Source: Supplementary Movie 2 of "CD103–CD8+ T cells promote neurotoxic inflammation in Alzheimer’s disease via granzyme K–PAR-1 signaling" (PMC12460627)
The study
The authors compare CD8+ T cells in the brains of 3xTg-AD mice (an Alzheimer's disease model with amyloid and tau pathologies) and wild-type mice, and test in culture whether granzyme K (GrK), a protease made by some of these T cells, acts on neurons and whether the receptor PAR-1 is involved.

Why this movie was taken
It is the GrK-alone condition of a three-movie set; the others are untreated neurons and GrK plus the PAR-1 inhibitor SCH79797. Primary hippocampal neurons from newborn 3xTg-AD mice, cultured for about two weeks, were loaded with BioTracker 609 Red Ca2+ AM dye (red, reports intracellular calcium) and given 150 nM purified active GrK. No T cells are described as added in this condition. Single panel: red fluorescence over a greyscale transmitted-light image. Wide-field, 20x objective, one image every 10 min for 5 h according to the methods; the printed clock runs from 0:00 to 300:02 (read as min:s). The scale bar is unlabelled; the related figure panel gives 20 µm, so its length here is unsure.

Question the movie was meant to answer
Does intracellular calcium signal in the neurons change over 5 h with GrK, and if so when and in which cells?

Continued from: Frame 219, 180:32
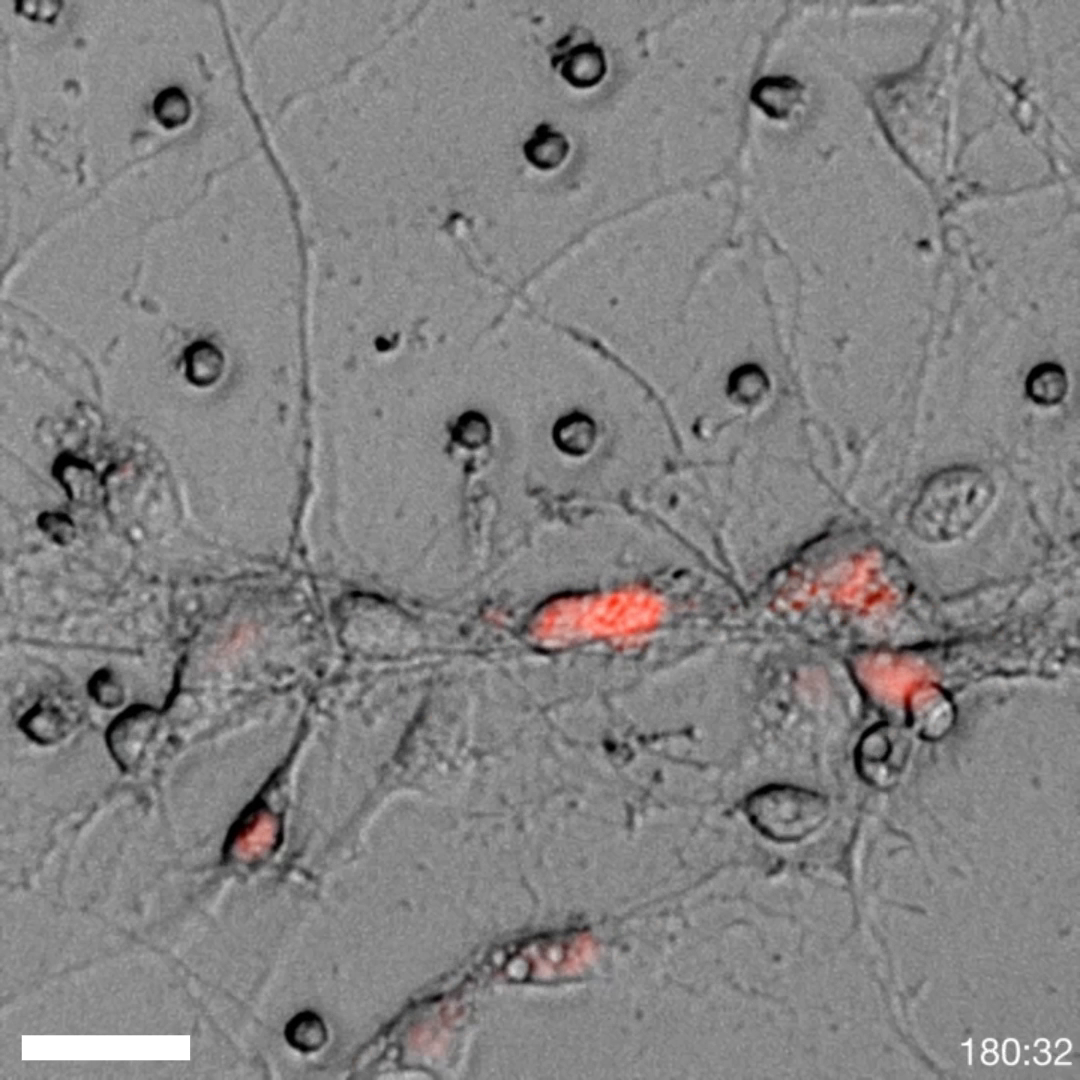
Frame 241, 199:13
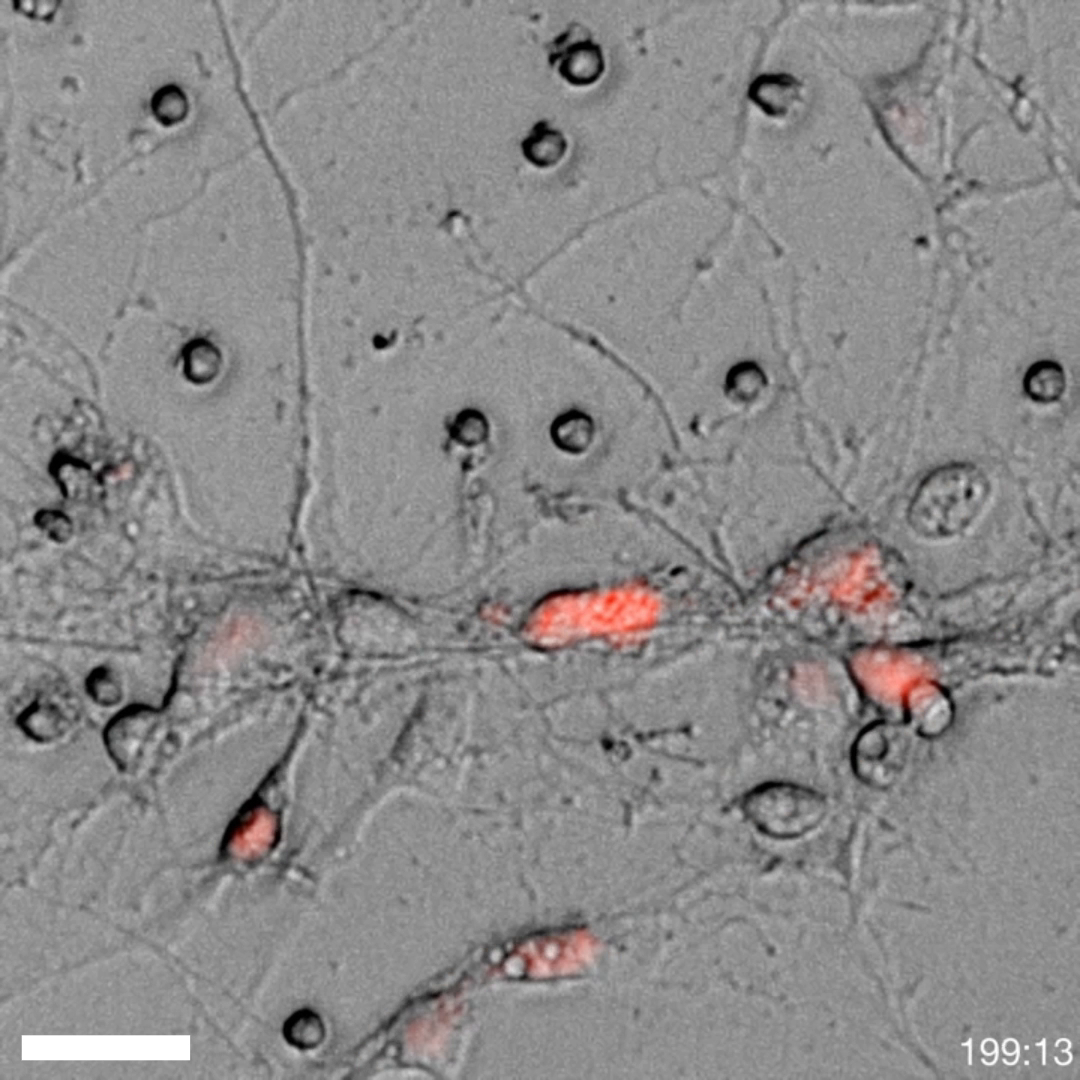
Calcium control is slipping in still more cells, now including one well away from the bundle. The large, angular cell on the far side of the network, where several processes meet, goes from a bare trace to a diffuse signal by 190:30 and holds it to 199:13. The vacuole-filled cell brightens at the same sampling step and its vacuoles remain dark, consistent with calcium or dye building in the surrounding cytosol or organelles. Its neighbour, the large granular cell below the bundle and the spot in the granular cell mass strengthen more modestly.

The granular and oval somata on the bundle stay bright, and the wedge-shaped cell keeps its patchy, vesicle-sparing signal. Early cells near a plateau while late cells climb would fit delayed, cell-specific failure of calcium balance, but different rates of dye uptake could do the same.

Two unlabelled cells change shape. The flat cell above the wedge-shaped cell is now a rounded body with vesicle-like contents. The rounded cell that had condensed below the bundle widens and becomes round again, so its shrinkage was reversible or has given way to swelling. Main neurites stay continuous.

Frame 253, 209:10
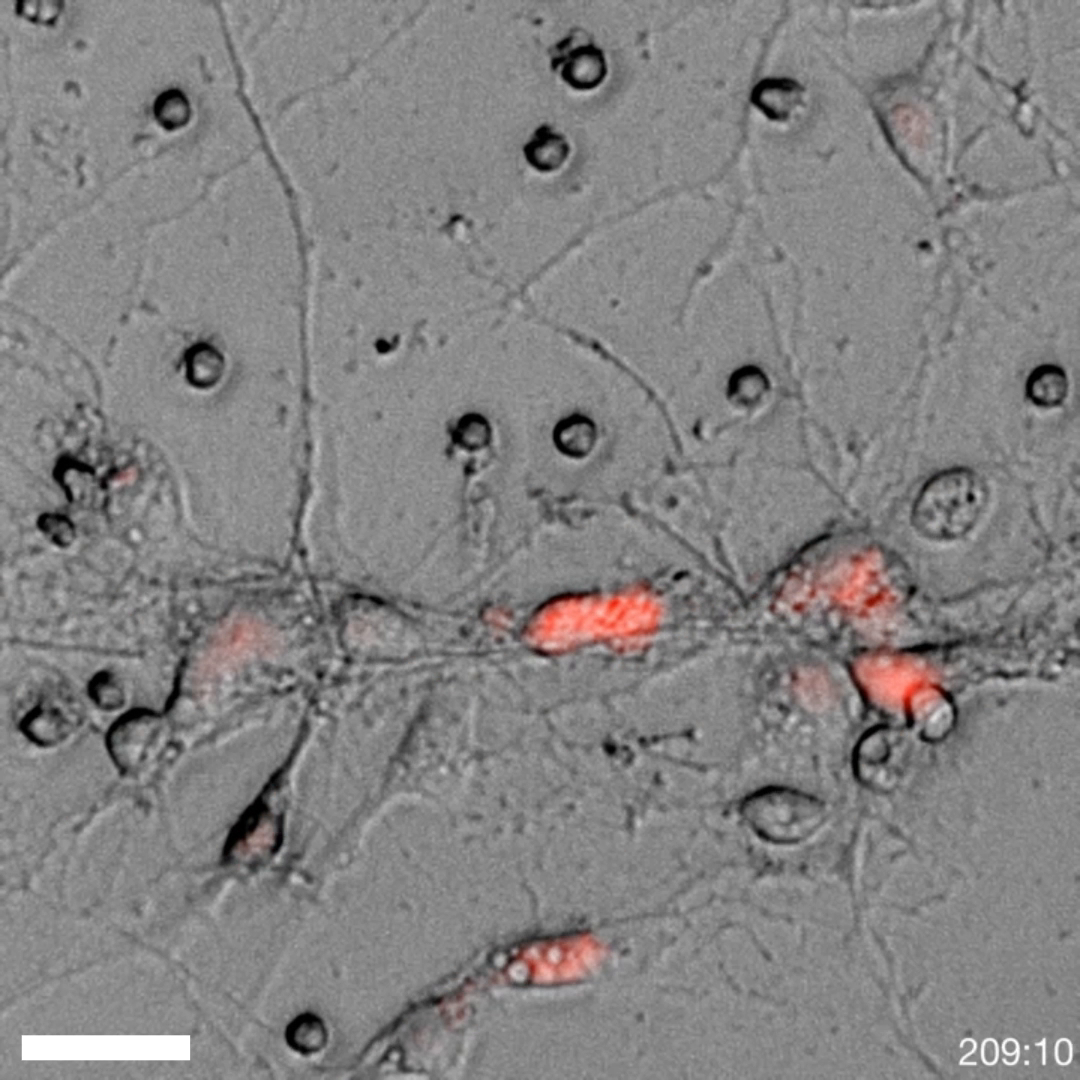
Two responding cells now lose most of their calcium-dye signal at the same sampling step, so sustained elevation no longer runs in only one direction. The teardrop-shaped neuron falls to a faint, patchy remnant by 200:28 and then holds. Its soma was already compact and dark-rimmed well before the signal rose and changes little here, so clearance of calcium, as in the oval soma's first transient, fits better than new shrinkage with dye leaking out; its main process is still continuous. The neighbour of the vacuole-filled cell drops to a small spot, by clearance or through local refocusing.

Bleaching or a field-wide change is unlikely, because the granular and wedge-shaped cells stay bright and the vacuole-filled cell and the patch beside the rounded bodies strengthen. The large cell on the bundle also gains, the distant angular cell strengthens slightly, and another smooth soma on the bundle shows a bare trace. Cells are therefore diverging: some hold calcium or dye, others lose it.

The formerly flat cell above the wedge-shaped cell has completed its rounding into a compact, dark-rimmed sphere packed with vesicles, still almost without signal.

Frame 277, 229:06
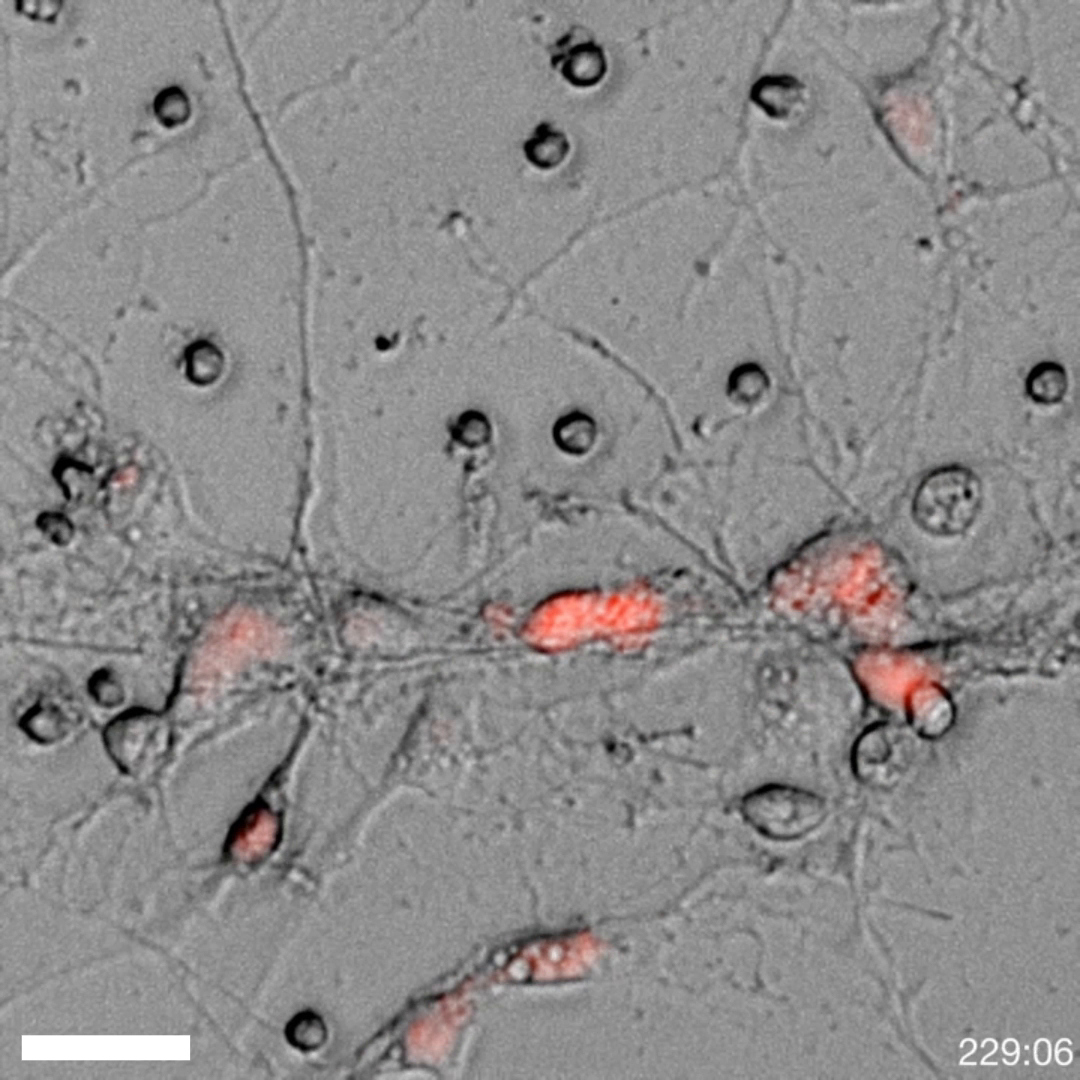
Individual cells are switching between higher and lower calcium-dye signal. The teardrop-shaped neuron stays dim until at least 219:08, then regains signal across much of its small, dark soma by 220:23 and holds it. That return argues against dye having leaked through a failing membrane; calcium fluctuating in a stressed cell fits better. The neighbour of the vacuole-filled cell recovers by 210:25, so its drop was temporary.

Other cells go the other way. The large granular cell just below the bundle falls below threshold by 210:25 and stays there with its granules intact. The vacuole-filled cell dims in two steps, losing about a third of its signal by 220:23, and the patch beside the rounded bodies also weakens. They may have cleared some calcium, though refocusing could contribute.

The large cell on the bundle and the distant angular cell strengthen modestly, as does a tiny spot where processes meet beside the angular cell, and another cell below the bundle shows a bare trace. The granular, oval and wedge-shaped cells stay bright, so calcium handling remains cell-specific, with main neurites continuous after 229 min of granzyme K.

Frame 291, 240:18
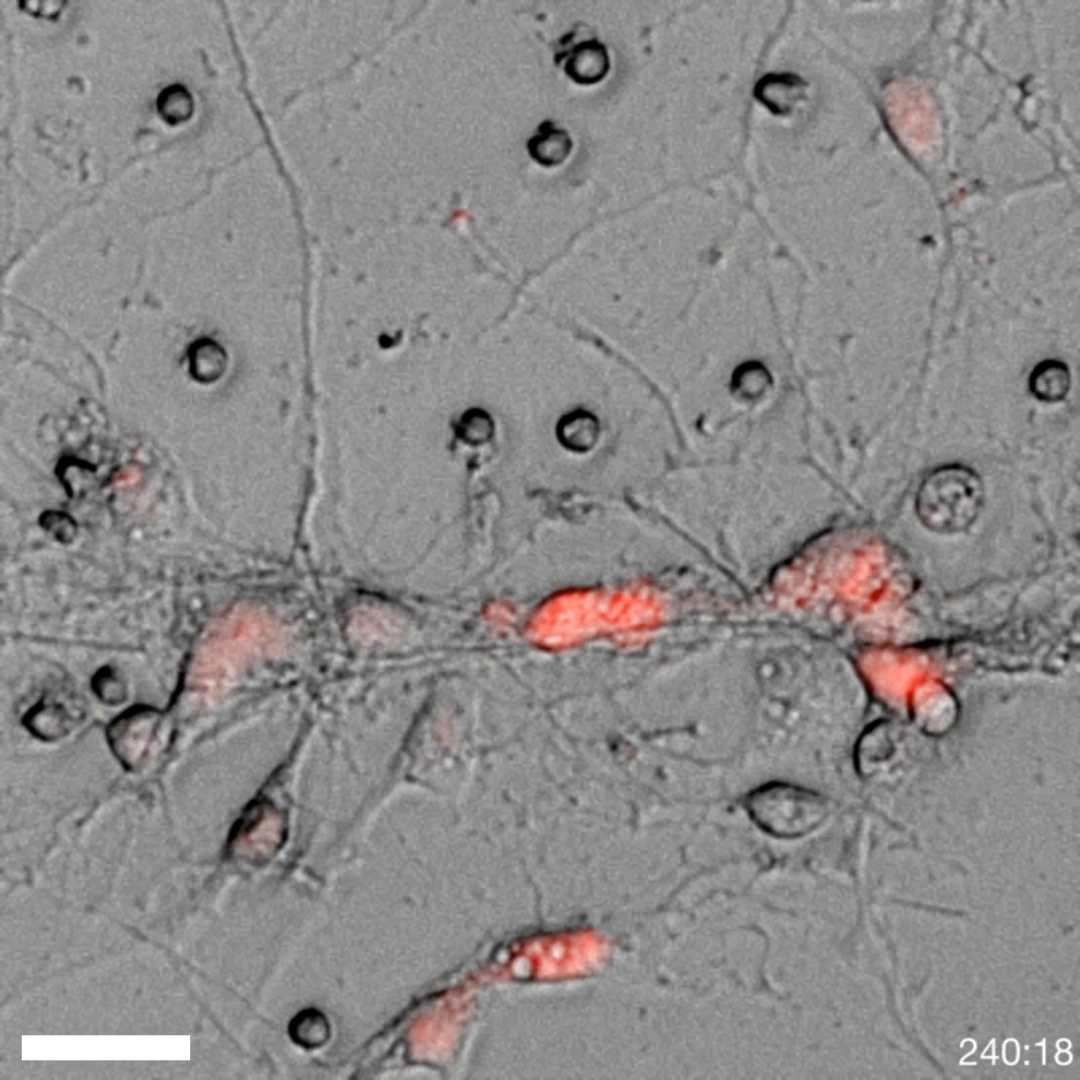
The teardrop-shaped neuron goes through another calcium swing: its signal climbs to its brightest by 230:20, stays high to 239:03, then drops to a weak, patchy remnant by 240:18. Its soma and main process persist, so repeated loading and clearance fits better than membrane rupture. The recovery noted at 229:06 was thus part of a roughly 20-min episode rather than a lasting return, though ten-minute sampling could merge several bursts. Its dark rim also begins to thin, as if the contracted soma is starting to relax or flatten.

The vacuole-filled cell swings the opposite way: it dims further by 230:20, then brightens about threefold around its still-dark vacuoles at 240:18. The smooth soma on the bundle and the distant angular cell strengthen modestly, and a rounded soma attached to the bundle gains its first clear signal. These opposite changes argue against a uniform brightness shift. A small spot appears at the far end of the fine neurite above the bundle; this end has not advanced, so a local swelling holding calcium or dye is more likely than active growth.

The granular, oval and wedge-shaped cells stay bright, while the large granular cell just below the bundle remains below threshold. Recruitment continues after 240 min of granzyme K, with main neurites continuous.

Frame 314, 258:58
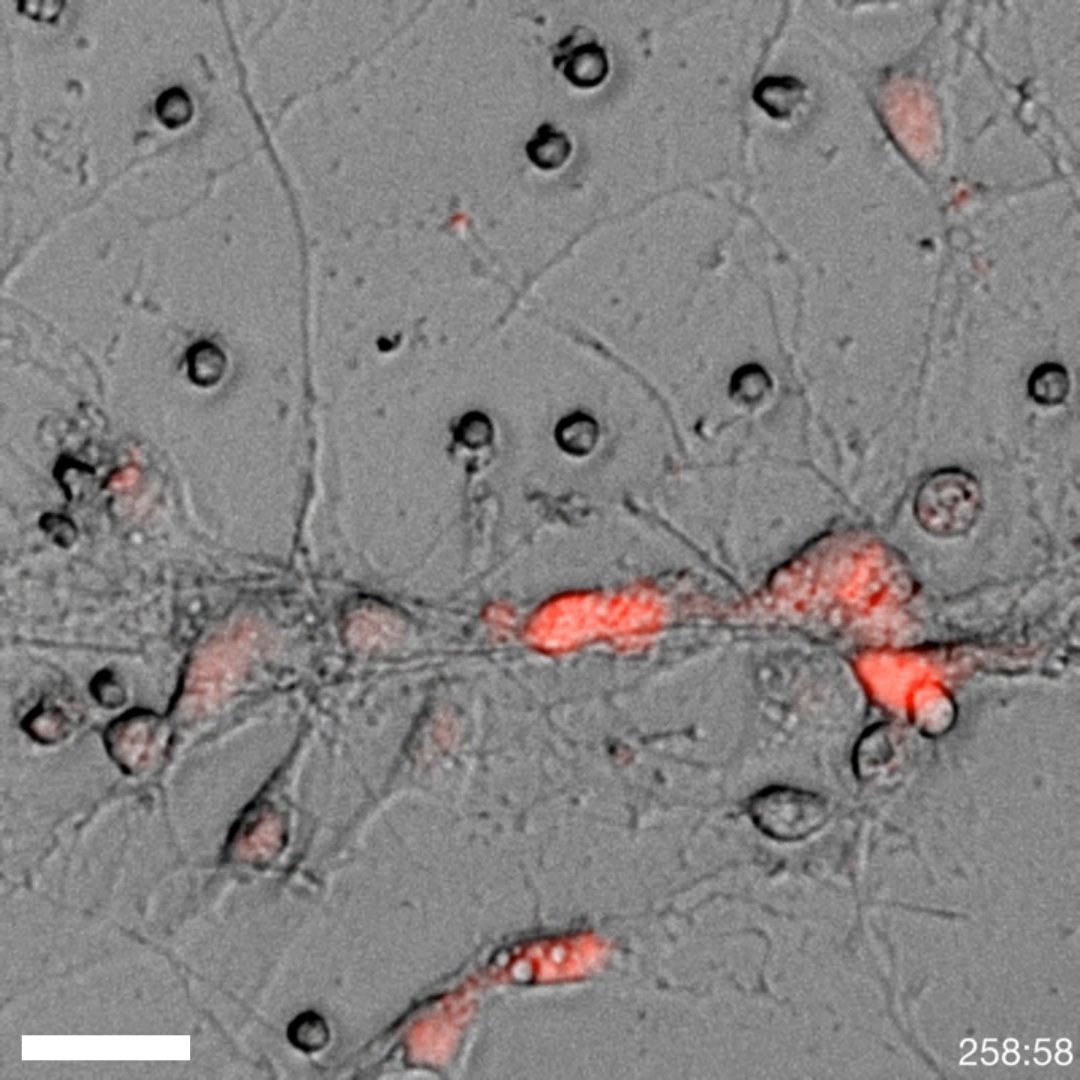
Calcium-dye signal is now reaching processes as well as somata. By 250:15 the bright cell beside the rounded bodies intensifies and a faint streak runs from it along the bundle, while signal between the granular and wedge-shaped cells becomes more continuous. Calcium entering these processes, or diffusing from loaded somata, could explain this; dye spread or slight refocusing at the same step could too.

The large granular cell just below the bundle regains a bare trace after about 40 min below threshold, so its earlier loss was not lasting. The teardrop-shaped neuron partly recovers, whereas the large cell on the bundle weakens and its signal narrows, so cells still move in opposite directions.

The vesicle-filled sphere above the bundle, which was a broad, flat cell before it rounded up, also gains its first clear signal, about 50 min after reaching that shape. In this cell loss of spreading came before any detectable calcium rise; calcium may be entering a dying cell, or dye may be gathering in its vesicles. One smooth, spindle-shaped soma remains below threshold, and main neurites stay continuous after 259 min of granzyme K.

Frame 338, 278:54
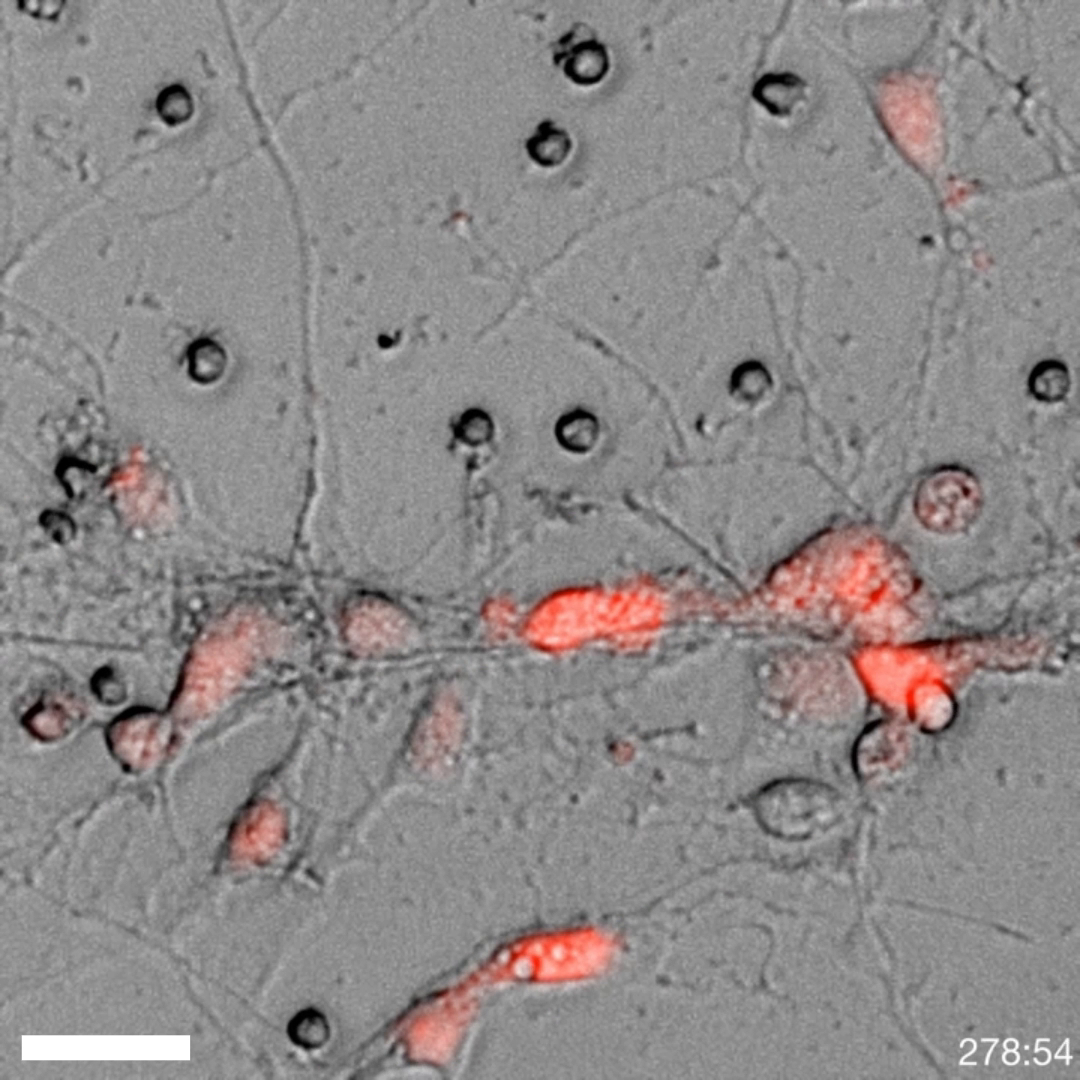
Calcium-dye signal is now rising together in most cells that were weak or fluctuating. The large granular cell just below the bundle fills with diffuse signal in two steps, by 260:13 and 270:11, then holds. The teardrop-shaped neuron follows the same steps into another upswing, and signal spreads across the cell in the granular mass and the narrow soma below the bundle. The large cell on the bundle regains signal, so the opposite swings seen earlier have largely given way to gains.

Wider failure of calcium removal, or continued entry or store release, would fit. But several rounded cells, including the vesicle-filled sphere, brighten too, so slow dye accumulation remains a serious alternative. The smaller, dark round bodies stay unlabelled, arguing against raised background.

Shape changes accompany the rise. The teardrop-shaped neuron loses its thick dark rim, and a rounded swelling forms at its neck, where the main process leaves; this could be a bleb or focal swelling. The spindle-shaped cell still shows no signal, yet its rim softens. The neurite-end spot dims but persists. One fine process beyond the spindle-shaped cell lengthens by about half, so outgrowth continues there after 279 min of granzyme K.

